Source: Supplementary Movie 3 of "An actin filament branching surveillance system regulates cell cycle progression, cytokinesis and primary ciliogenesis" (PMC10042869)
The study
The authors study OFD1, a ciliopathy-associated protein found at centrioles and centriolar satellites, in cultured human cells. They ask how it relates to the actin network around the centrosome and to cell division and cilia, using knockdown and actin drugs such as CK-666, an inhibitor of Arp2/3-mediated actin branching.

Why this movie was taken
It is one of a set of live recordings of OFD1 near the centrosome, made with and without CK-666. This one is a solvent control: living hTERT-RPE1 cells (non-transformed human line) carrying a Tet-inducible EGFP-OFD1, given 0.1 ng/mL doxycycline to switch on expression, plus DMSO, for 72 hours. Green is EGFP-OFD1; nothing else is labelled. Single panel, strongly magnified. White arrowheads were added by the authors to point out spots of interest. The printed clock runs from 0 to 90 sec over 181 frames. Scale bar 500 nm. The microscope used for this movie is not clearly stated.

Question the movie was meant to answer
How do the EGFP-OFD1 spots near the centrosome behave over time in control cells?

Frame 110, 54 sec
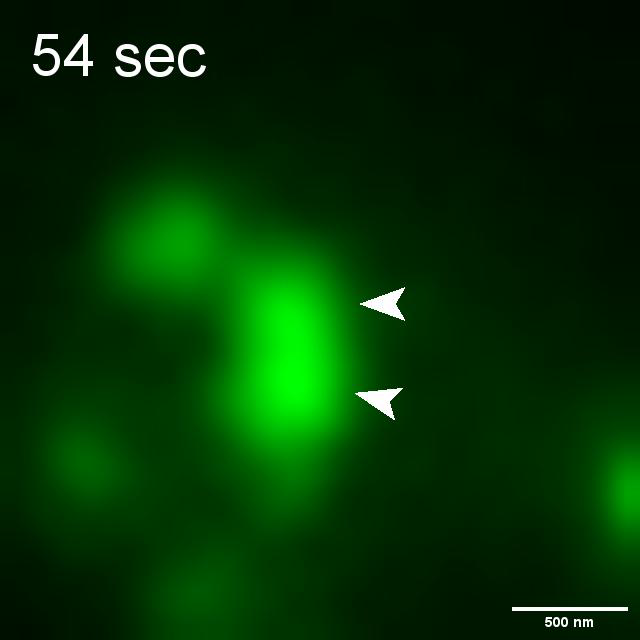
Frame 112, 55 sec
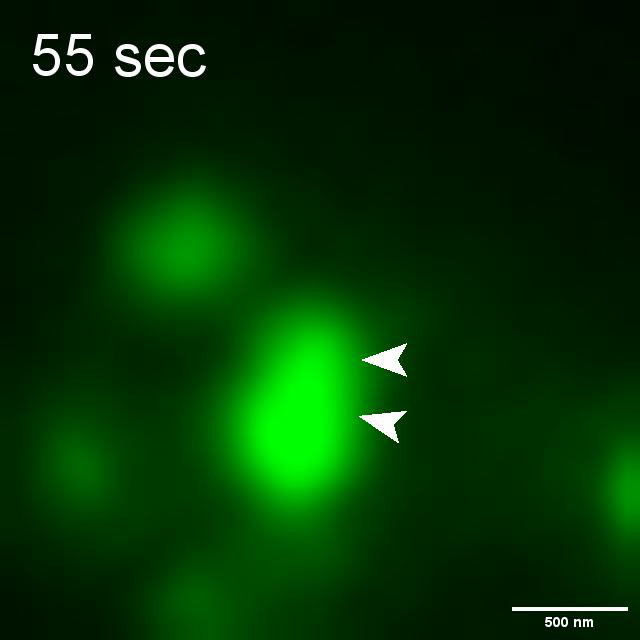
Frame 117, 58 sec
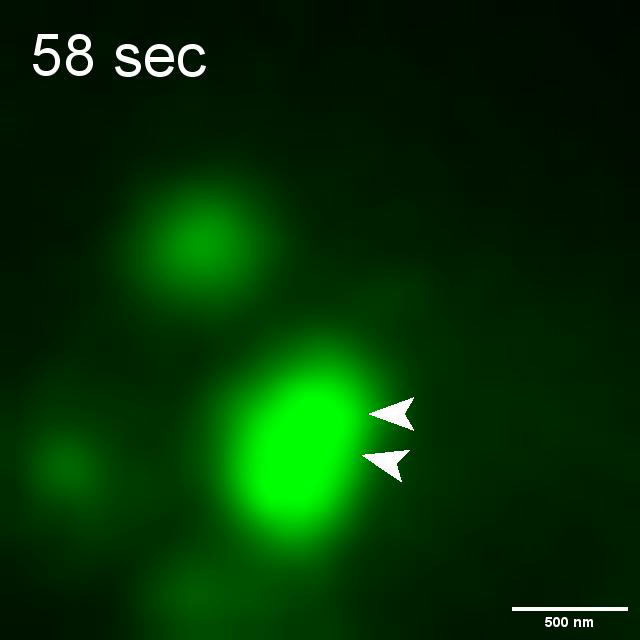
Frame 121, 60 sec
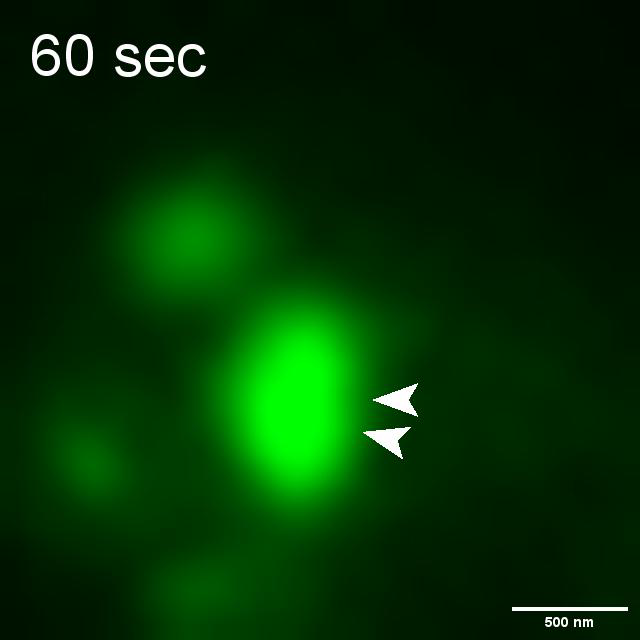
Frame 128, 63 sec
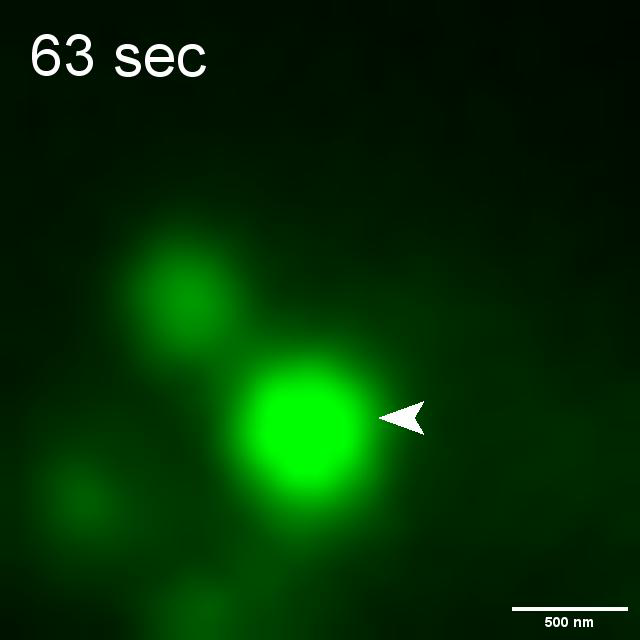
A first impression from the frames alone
The pair begins to compact as it loses visible connection to the arm granule. Seen: for 54 seconds the arrowed pools stay about 0.35 to 0.45 µm apart while signal usually bridges the upper pool to the arm granule. Between 54 and 55 sec the pair swings away, the bridge almost vanishes, the authors' arrowheads step closer together and the saturated core becomes continuous. The pools are no longer separable by 58 sec and one round body is present by 63 sec. Inference: the arm link may hold the upper pool out, so losing it would let the pair draw together, by cohesion of soft material or by relaxation of a shared scaffold. This gives an order (release, then coalescence) that the background does not mention. Against it: the link had weakened before (21 and 49 sec) without compaction, and tilt in depth could weaken the bridge and shorten the pair together.

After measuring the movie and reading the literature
Apparent link between green spots is optical blur
In one short recording, two touching protein spots swing away from a neighbour and look like one spot a few seconds later, but the apparent link to the neighbour is what blur between close spots would give, and the merged spot later stretches out again and stays round when the neighbour returns.

This rests on one event in one movie; the two other OFD1 movies opened contain no fusion. The deciding tests, depth tracking, cutting the link and repeated events, cannot be run here.

The idea is that a neighbouring granule ('arm') holds one OFD1 pool out and that losing it lets two pools coalesce. What is seen: to 54 s the pools are 402 ± 16 nm apart; in 1.5 s the pair moves 333 nm downward while the arm hardly moves, and the saddle to the arm falls from 0.81 to below 0.4. Spacing shortens to about 330-340 nm and stops. Rounding comes only at 61.5-63 s. Merging at 58 s is an impression given by saturation and arrowheads that close early.

The bridge is blur as far as this image can show. Round spots fitted with the bridge zone left out predict the light in it to -0.1 ± 2.8 of 153 grey levels before separation, and no phase has a positive excess. An unlabelled or very thin link is untested. A curve of bridge against distance, trained on other frames, underpredicts the drop by 0.09 or 0.16, partly through extrapolation. So distance alone does not account for it; rotation, shape and brightness also change.

Does losing it matter? Two earlier weakenings, at 21-23 and 49-53.5 s, left spacing at 417 and 394 nm. Earlier spacing and bridge strength correlate weakly, in the direction the idea does not predict. After 67 s the arm is back in contact and the pair remains round.

The first reader missed that the 'fused' body is oval again at 63.5-66.5 s, near 290 nm on a rotated axis, then round in one frame with a 162 nm jump. Tilt, shuffling of spots or incomplete fusion are candidates; the arm touched the core at 64 s and could contribute, though its fitted signal did not fall afterwards.

In the one CK-666 movie, called stable by the authors, neighbouring spacings still range 433-550 and 428-648 nm, so a projected change of 70 nm is weak evidence. In the one fission movie a spot goes round, oval and rounder before splitting.

Fig. 2b and Response Fig. 4 show this movie as fusion, without mentioning the arm. Against my reading, the pair stays mostly compact for 23 s, so true fusion is quite possible; only the release mechanism is unsupported. Depth movement is inferred, not shown.

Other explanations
1. Arm link holds the upper pool out; its loss lets the pair coalesce (reader), about 5%. FOR: in the 1 event, step 1 starts within 1-2 s of the deepest bridge loss; bridge falls somewhat more than distance predicts. AGAINST: 1 earlier sustained weakening (49-53.5 s) left spacing at 394 nm; another brief one at 21-23 s is in the below-baseline list while 20-24 s spacing was 417 ± 9 nm. So 0 of 2 earlier weakenings gave compaction. Pre-54 s ratio and spacing: rho -0.13, p 0.17; ellipse separation r -0.12 to -0.33 at all lags. This weak negative sign is the direction the idea does NOT predict (a stronger link should go with wider spacing), although arm distance and spacing correlate +0.34. Spacing plateaus 4 s after release; round state persists with contact restored.
2. True fusion unrelated to the arm (authors), about 40% that the pools have truly merged by the end; compatible with the main account of the separation step. FOR: compact to 90 s; flux about the sum of the pools. AGAINST: re-extension; width near a single pool; stacking also conserves flux.
3. Directed pull toward the bottom spots, about 12%. FOR: 333 nm in 1.5 s. AGAINST: no cytoskeletal label.
4. Pure display artefact of the shortening, about 7%. FOR: saturation hides the dip; arrowheads run early. AGAINST: censored fits still shorten.
Probabilities overlap and need not sum to one.

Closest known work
Nearest opened: PMC10042869 (source, opened in passages and figures): same event, reported as fusion. Left as new: only a description in 1 movie (two-step shortening, re-extension, no detectable bridge excess), with no new mechanism shown.
PMC8514506 (opened, passages): optical-tweezer condensates; stretched droplets behave like springs, fusion times 30 ms to 1.8 s at R = 3 micrometres. Same: a released soft droplet rounding up. Differs: in vitro, no neighbour release.
PMC6070812 (opened, passages): GFP-CEP131 satellites tracked every 8 s; apparent coalescence under sorbitol. Differs: osmotic stress, no pair-level order.
PMC10901237 (opened, passages): intercentriolar fibres dock satellites; a possible shared scaffold, no live fusion order in passages read.
PMC6627235 (opened, passages): satellites as 70-100 nm membraneless granules.
Search hits not opened: PMC13039813, PMC11788481. Eight searches showed no paper on tether release before satellite fusion.

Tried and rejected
Constant-threshold contour length: barely changes from 54 to 58 s (765 to 769 nm) while brightness grows, so not a spacing measure; on its own it shows no compaction then. Six-Gaussian fit: components swap and the tail component reaches its bounds; used for the saddle check and starting points. Free-bridge saddle check (r 0.99) was partly circular, so it was repeated with the bridge zone excluded. Distance-only prediction: did not fully explain the drop (residual -0.09 or -0.16), so 'distance alone' is withdrawn. Two-component separation after 62 s: ambiguous (false 440 nm from a faint component), replaced by calibrated ellipse width. Late fission-movie fits after 75 s: contaminated. Repeated frames: none found.

